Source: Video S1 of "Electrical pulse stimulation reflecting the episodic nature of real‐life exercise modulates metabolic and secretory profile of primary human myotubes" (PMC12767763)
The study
The authors grow muscle cells from thigh muscle (vastus lateralis) biopsies of metabolically healthy men, differentiate them into myotubes, and apply electrical pulses through carbon electrodes in the dish as a culture model of exercise. They compare a continuous 24 h protocol, an intermittent 24 h protocol and unstimulated controls, measuring metabolism and secreted products.

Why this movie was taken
It shows a culture under the continuous protocol (1 Hz, 2 ms pulses, 11.5 V in six-well or 4.0 V in 12-well plates); a companion movie shows the intermittent one. Stimulation started after about 5 days of differentiation. It is a single transmitted-light view; no fluorescent marker is described. The black border is only video framing. No clock or scale bar is visible. The donor, plate type, time within the 24 h, frame interval and playback speed are not stated.

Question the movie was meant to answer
What, if anything, do the cultured myotubes visibly do during continuous pulse stimulation, and which parts of the field are involved?

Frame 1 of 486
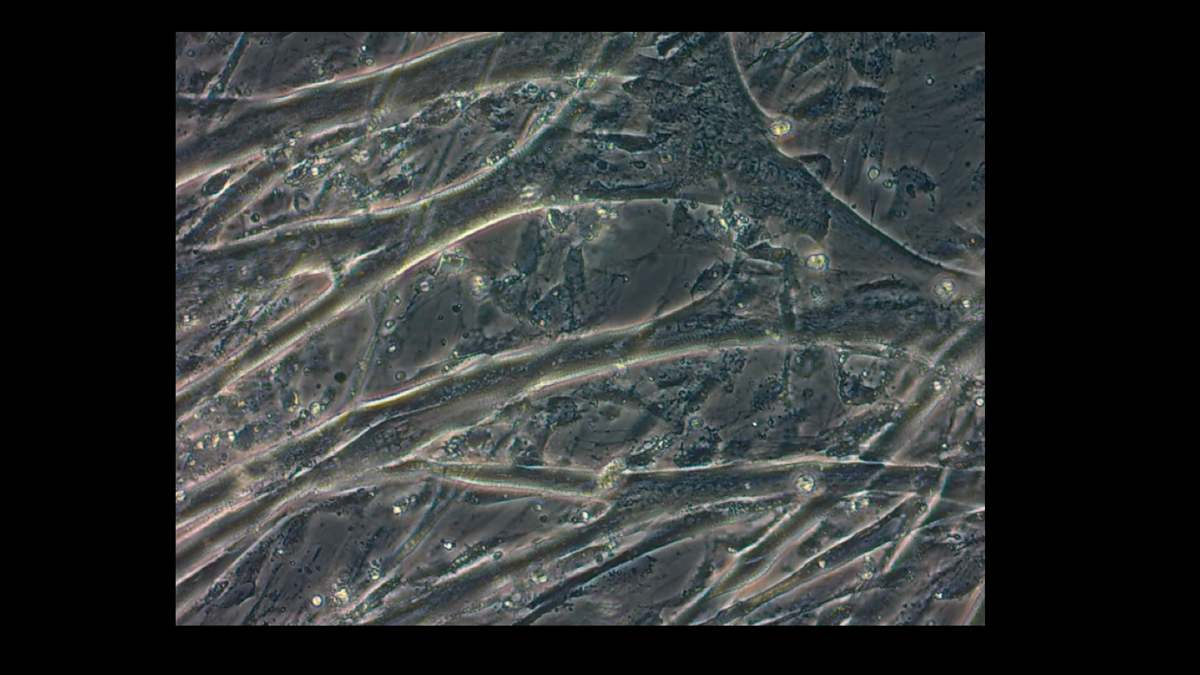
These are human myotubes, long multinucleated cells formed when muscle precursors from a biopsy stop dividing and fuse. Several run roughly parallel, some branching or merging into a broad, flat sheet, with thin, spread mononucleated cells between them, probably unfused myoblasts or fibroblasts. The small bright round bodies are probably dead or detached cells and debris, common in such cultures.

The culture has no motor nerve, so the electrodes take its place. In muscle generally, a pulse depolarises the membrane, voltage sensors (Cav1.1) open ryanodine receptors, calcium leaves the sarcoplasmic reticulum and binds troponin, and myosin pulls on actin until SERCA pumps the calcium back. At 1 Hz each pulse should produce a separate twitch, but only in cells with assembled sarcomeres and working calcium coupling. The movie tests which cells have reached that stage.

Here the myotubes are well spread and attached, and some are apparently mature: fine, regular cross-banding runs along the edges of the larger ones, clearest in the close-up, consistent with aligned sarcomeres. The cells between them show no such banding. One still frame cannot tell whether any cell is contracted or relaxed; if twitching occurs, I would expect it in the banded myotubes, with their neighbours dragged passively.

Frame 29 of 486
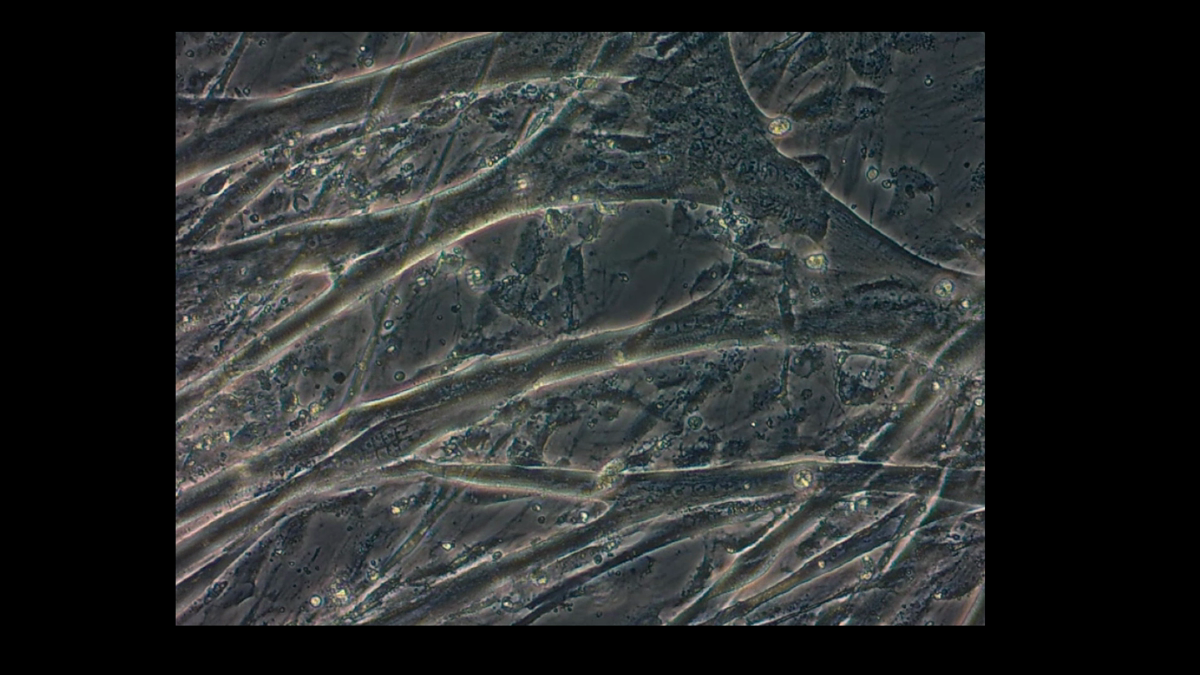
The myotubes give one quick twitch in this interval. From about frame 6, the arm joining the upper central myotube to the broad sheet jumps sideways by roughly a twentieth of that myotube's width, and within a few frames it starts back, about halfway home by frame 14 and at rest by frame 20 to 25. The sheet moves with it in the same direction while the banded myotube below moves the opposite way, so this is not the dish sliding. The quick rise and slower return fit calcium release, brief sarcomere shortening and relaxation as calcium is pumped back, though calcium is not seen here.

The still earlier change is different: around frame 3 the whole field shifts together, sharpens and darkens, which is probably a stage or focus disturbance.

Once relaxed, the banded myotubes hold their length, with no tetanus or contracture. The small movement fits cells pulling against firm attachments. One twitch cannot yet be tied to a pulse.

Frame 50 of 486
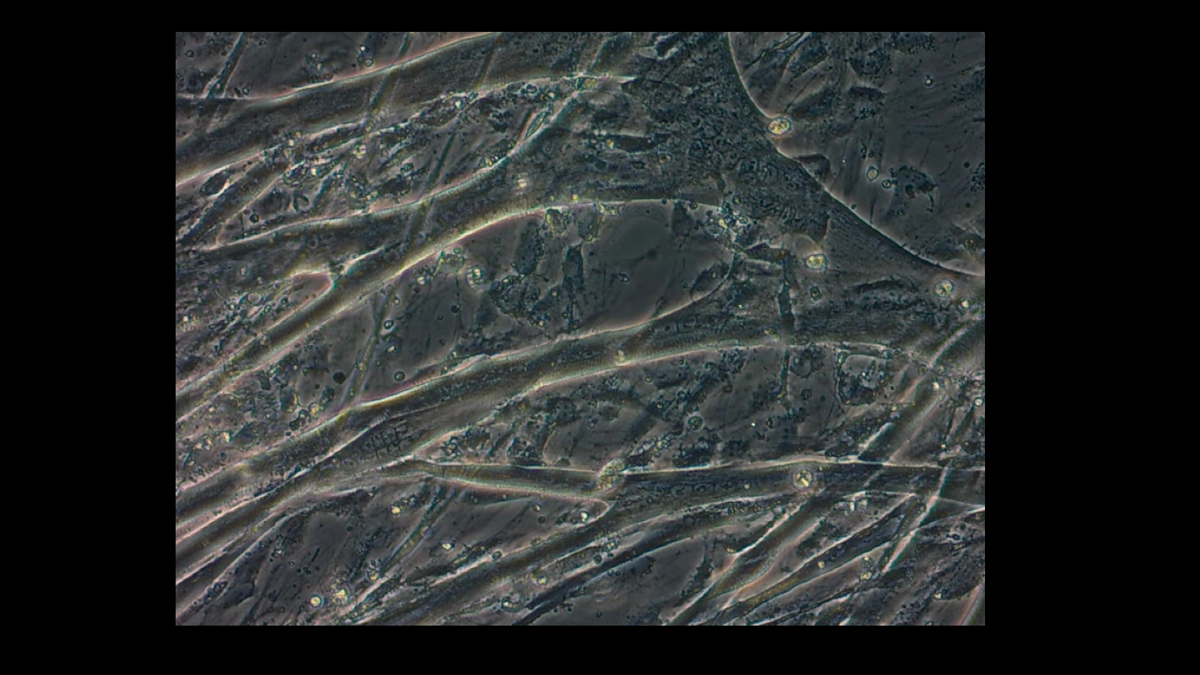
The myotubes twitch again, at about frame 37, some 31 frames after the first time. The arm beside the upper central myotube, the sheet and the banded myotube below all start together and move in the same directions and by about the same amount as before, then relax to where they began. That sameness suggests the same cells are being driven along the same lines of force.

Full displacement is reached within about three frames, whereas half the return takes roughly eight. In muscle generally, cross-bridges engage quickly once calcium binds troponin, while relaxation waits for SERCA to lower calcium and for cross-bridges to let go, so this asymmetry suits a twitch better than a knock to the dish. The simultaneous start across separate myotubes points to a shared trigger, and a field pulse is the obvious candidate. Two beats cannot yet prove a rhythm. Between them the cells lie still and hold their attachments.

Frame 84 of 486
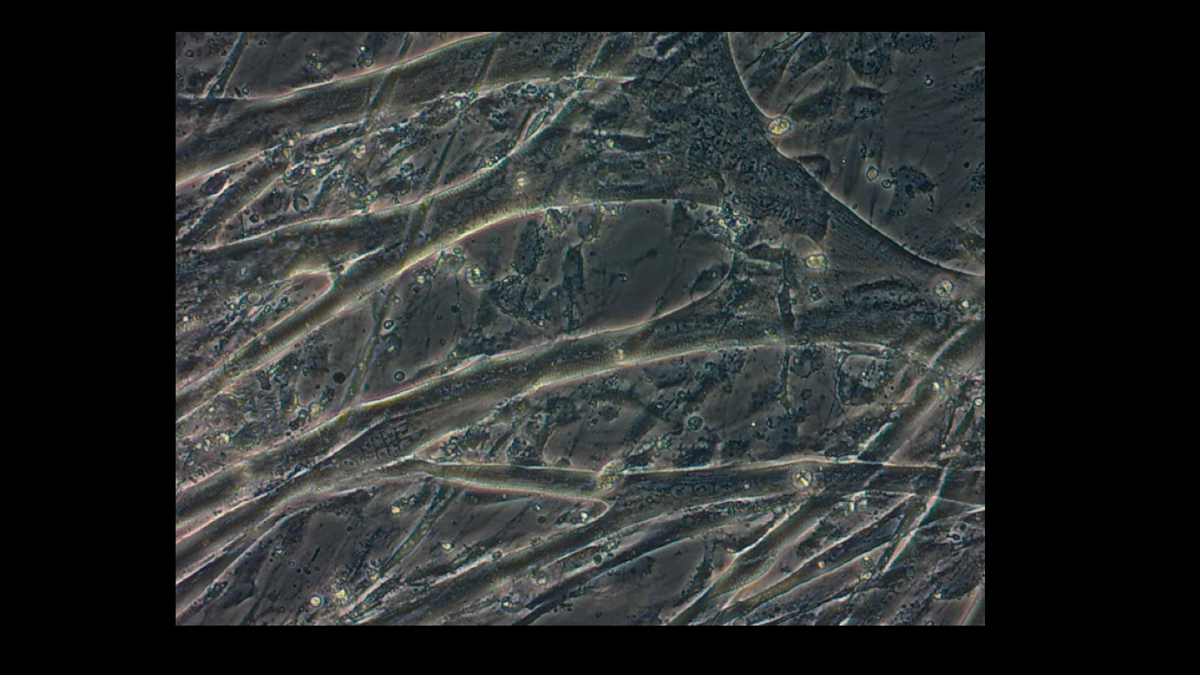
A third twitch starts at about frame 65, 28 frames after the second, so the myotubes are now beating with a rhythm. If each beat answers one 1 Hz pulse, playback is close to real time, at roughly 28 to 30 frames per second. The arm, the sheet and the lower banded myotube again move together and return.

A regular, field-wide beat implies that the membrane is being depolarised, that depolarisation releases enough calcium to reach troponin, and that the banded sarcomeres can pull. None of those steps is imaged, so this is inference from the movement. It is not a foregone result: in one study, about half of the human myotubes grown from thigh muscle raised calcium when stimulated, yet none contracted [PMC4545874].

The shortening is small. The cells stay well spread and attached, so most of the force is probably held by their grip on the dish and each twitch is nearly isometric.

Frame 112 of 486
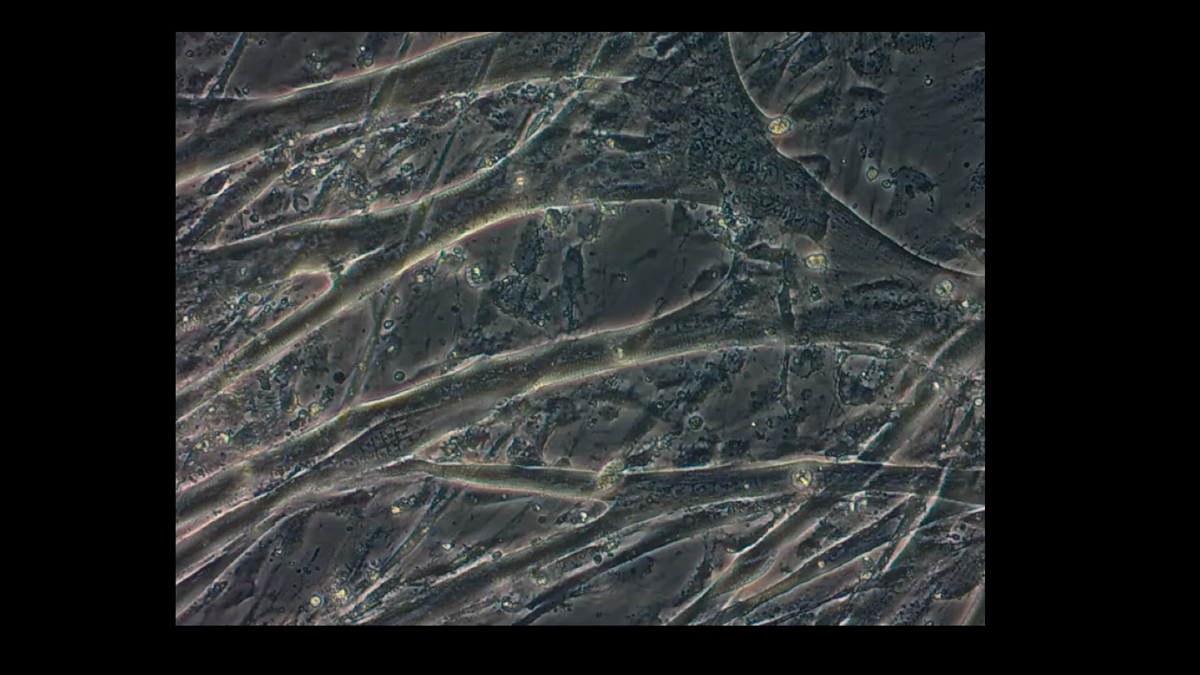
The fourth twitch begins at about frame 93, again 28 frames after the last, and the whole myotube network takes part. The broad sheet is drawn toward the upper central myotube almost as one piece, carrying its curved outer margin with it, while the sparsely covered area just beyond that margin does not move. The moving cell against still surroundings shows that the sheet is pulled, not the dish.

The thin cells crossing the upper central myotube act as natural strain gauges. At the beat they shift by about a third of the distance moved by the arm and then go back, so they are probably dragged passively by the cell beneath. They have no visible banding of their own.

By frame 112 the field has almost returned to its starting position, so nearly all the shortening is undone before the next beat is due.

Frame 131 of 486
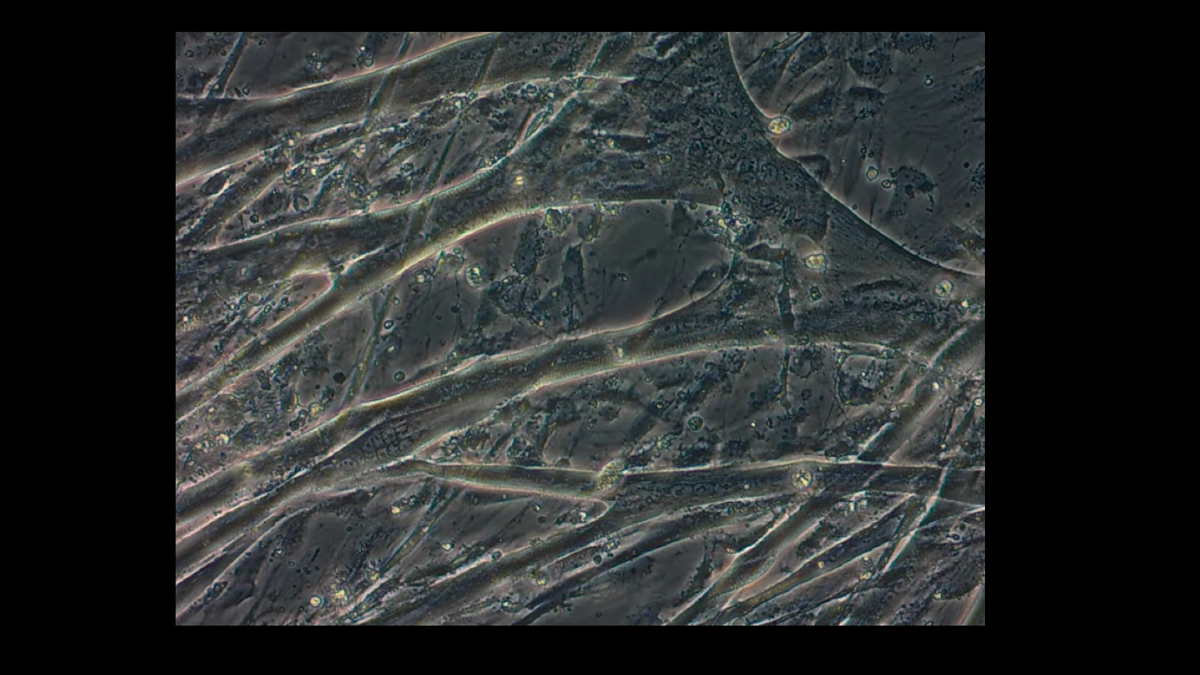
The myotubes twitch a fifth time, from about frame 122, and at frame 131 they are still relaxing. A single image here could pass for rest, because the cells are already more than halfway back, and the remaining offset is much smaller than a cell's width.

The small body over the upper central myotube behaves differently from the cell. It is carried along a little with the beat, but it also creeps steadily toward the cell's upper border and does not come back, so it is probably loosely held and carried by something other than the twitch.

Between beats the myotubes return to nearly the same length, with no stepwise shortening over five beats. That argues against calcium building up from pulse to pulse, which would be expected to leave the sarcomeres partly contracted.

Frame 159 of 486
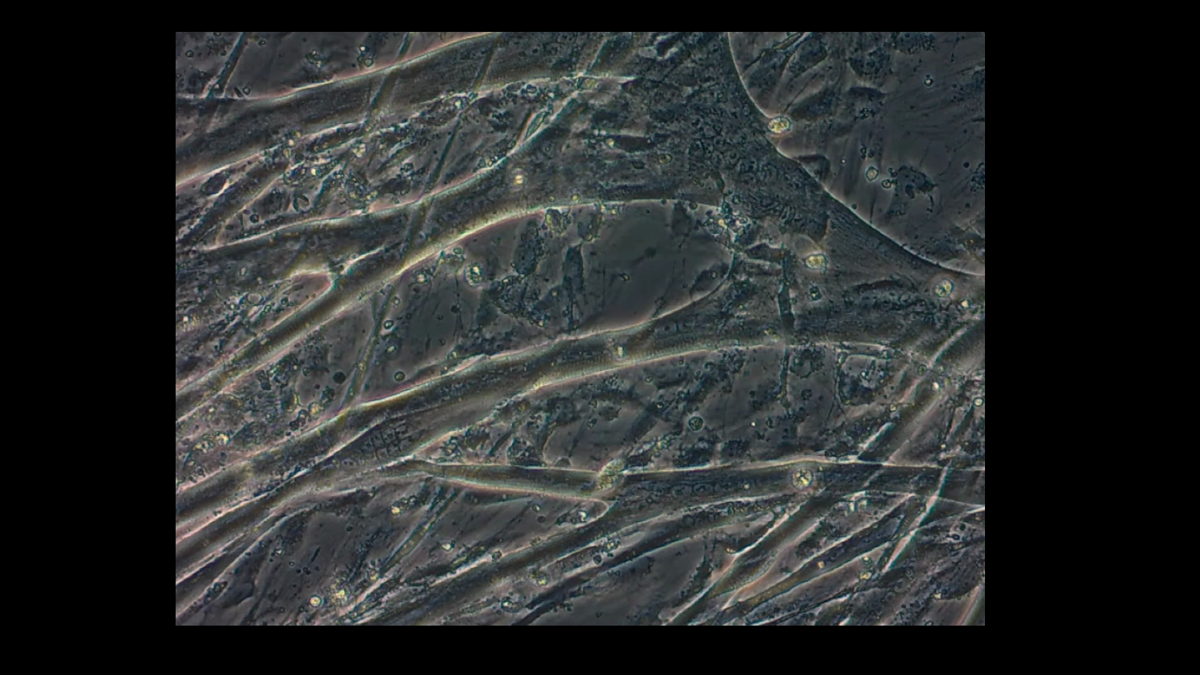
A sixth twitch starts at about frame 150, and frame 159 catches the cells on the way back. The onsets are now 27 to 31 frames apart; the scatter is small and may come partly from the camera, whose image renews only every two or three frames.

If the beat marks 1 Hz, contraction is complete within about a tenth of a second and half of it is undone within the next two to three tenths. That is a slowish twitch, as expected for young muscle cells: human myotubes carry much less SERCA message than adult fibres [PMC4545874], so calcium may be cleared slowly. Stretchy attachments and the camera's coarse timing could also shape the curve, so I would not read it as a calcium transient. At this pulse rate there is still time for nearly full relaxation, which is why the twitches stay separate instead of fusing.

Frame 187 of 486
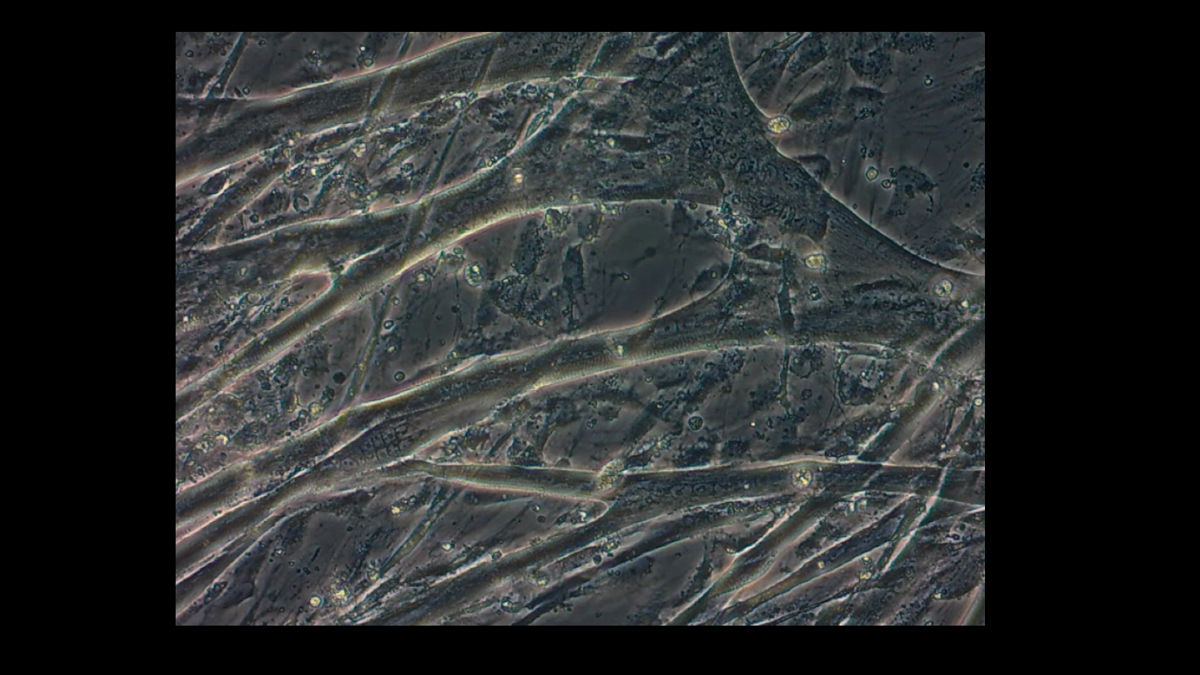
The seventh twitch comes at about frame 180, with the same pattern: the arm jumps most, the sheet follows it, and the lower myotube moves the other way and bows sideways before both relax. Near-identical repeats suggest that excitation reaches the same cells each time, without obvious skipped beats.

The mononucleated cells move only with their neighbours. They are nudged at each beat and return, with no crawling or ruffling of their own. Unfused myoblasts and fibroblasts usually do both noticeably within tens of minutes, so the movie probably covers seconds to minutes of the 24 h protocol, which fits a 1 Hz beat seen near real time. Why only some cells pull is probably a matter of maturity: mononucleated cells lack the aligned sarcomeres and coupled calcium release of the banded myotubes.

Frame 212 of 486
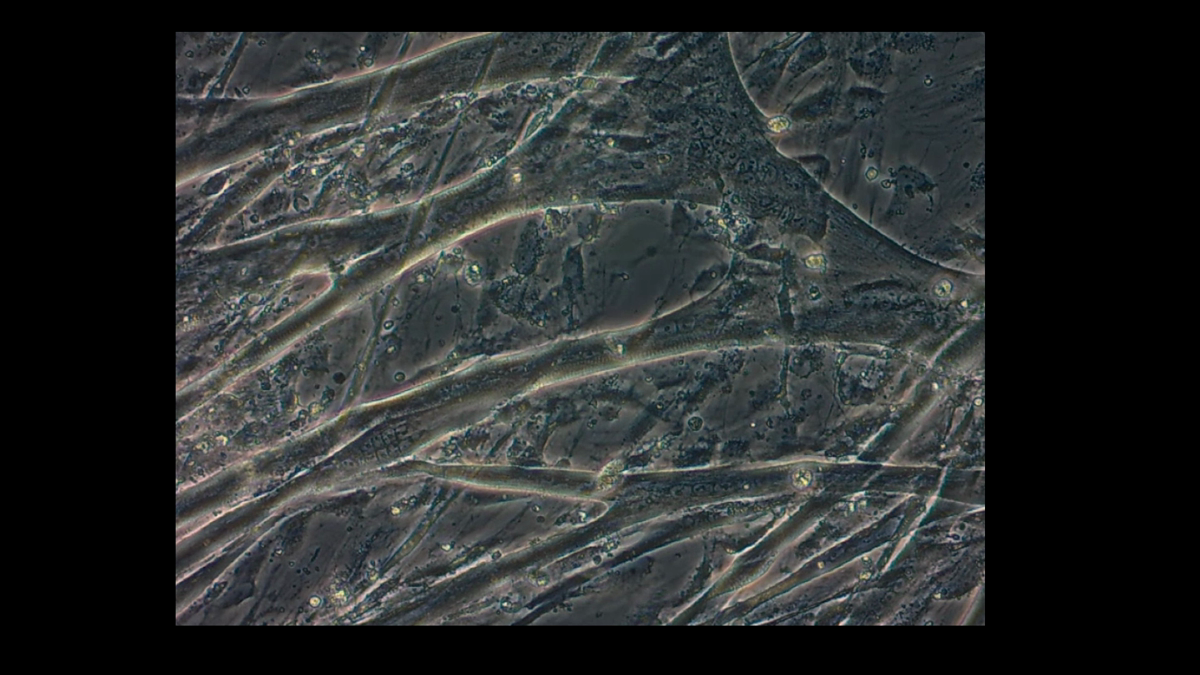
The myotubes twitch for the eighth time from about frame 207, and at frame 212 they are part-way through relaxing. The direction of movement is the best evidence that this is contraction. Along the upper central myotube, the part away from the sheet slides toward the sheet while the sheet end slides the other way, so the stretch between them shortens. The lower myotube does the same, its two ends drawing together as its middle bows sideways. A knock to the dish or stage would move everything one way.

The shortening is slight, less than one per cent even in the segment that shortens most clearly. It is too small to see as a change in the cross-banding, so the sarcomeres themselves are not resolved at work. Firm attachment along the cell probably restrains them, so that much of each pulse ends as tension and not movement.

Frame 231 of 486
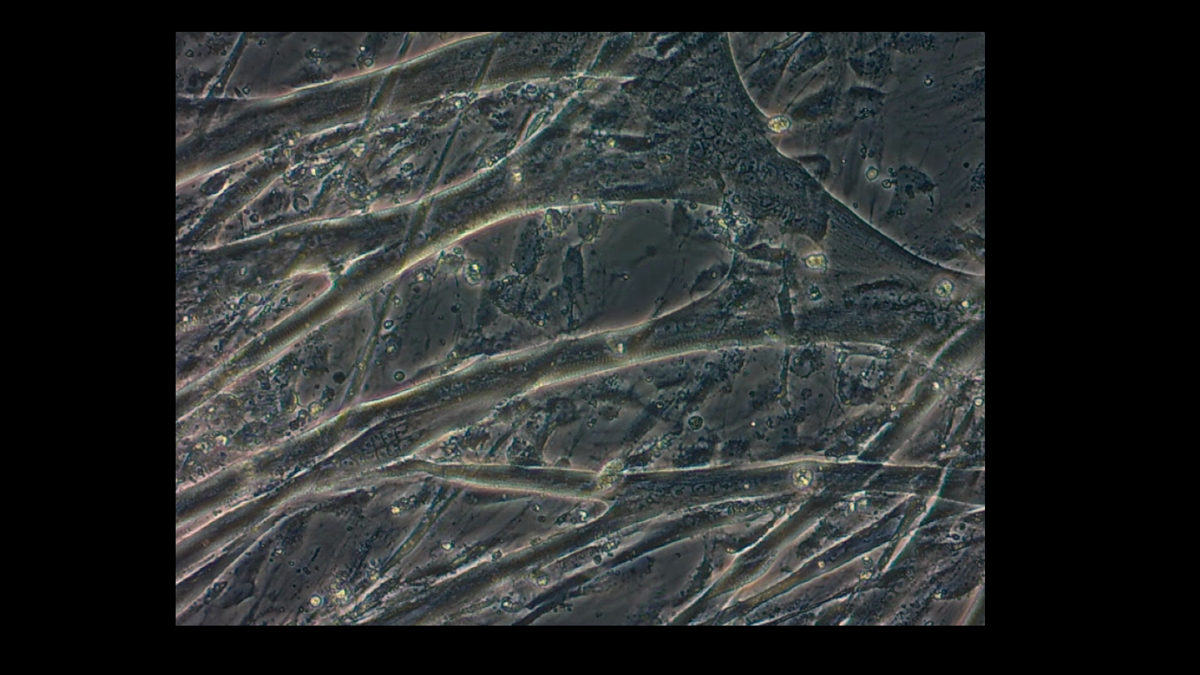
The myotubes finish relaxing from the beat that began just before this interval and then rest; no new twitch starts by frame 231. The arm, sheet and lower myotube ease back over the first ten frames or so and then lie still.

The rest phase is informative in itself. No myotube fires out of turn, although several are clearly able to contract. Human muscle cells grown without nerve typically do not contract spontaneously [PMC7909653], so a culture that is silent between beats and moves everywhere at once is what pulse-driven excitation should look like. Self-generated activity would be expected to start at different times in separate cells.

The interval is slightly shorter than one beat period, so the absence of a new onset does not mean a beat has failed. The body on the upper cell keeps creeping, even while the muscle is at rest.

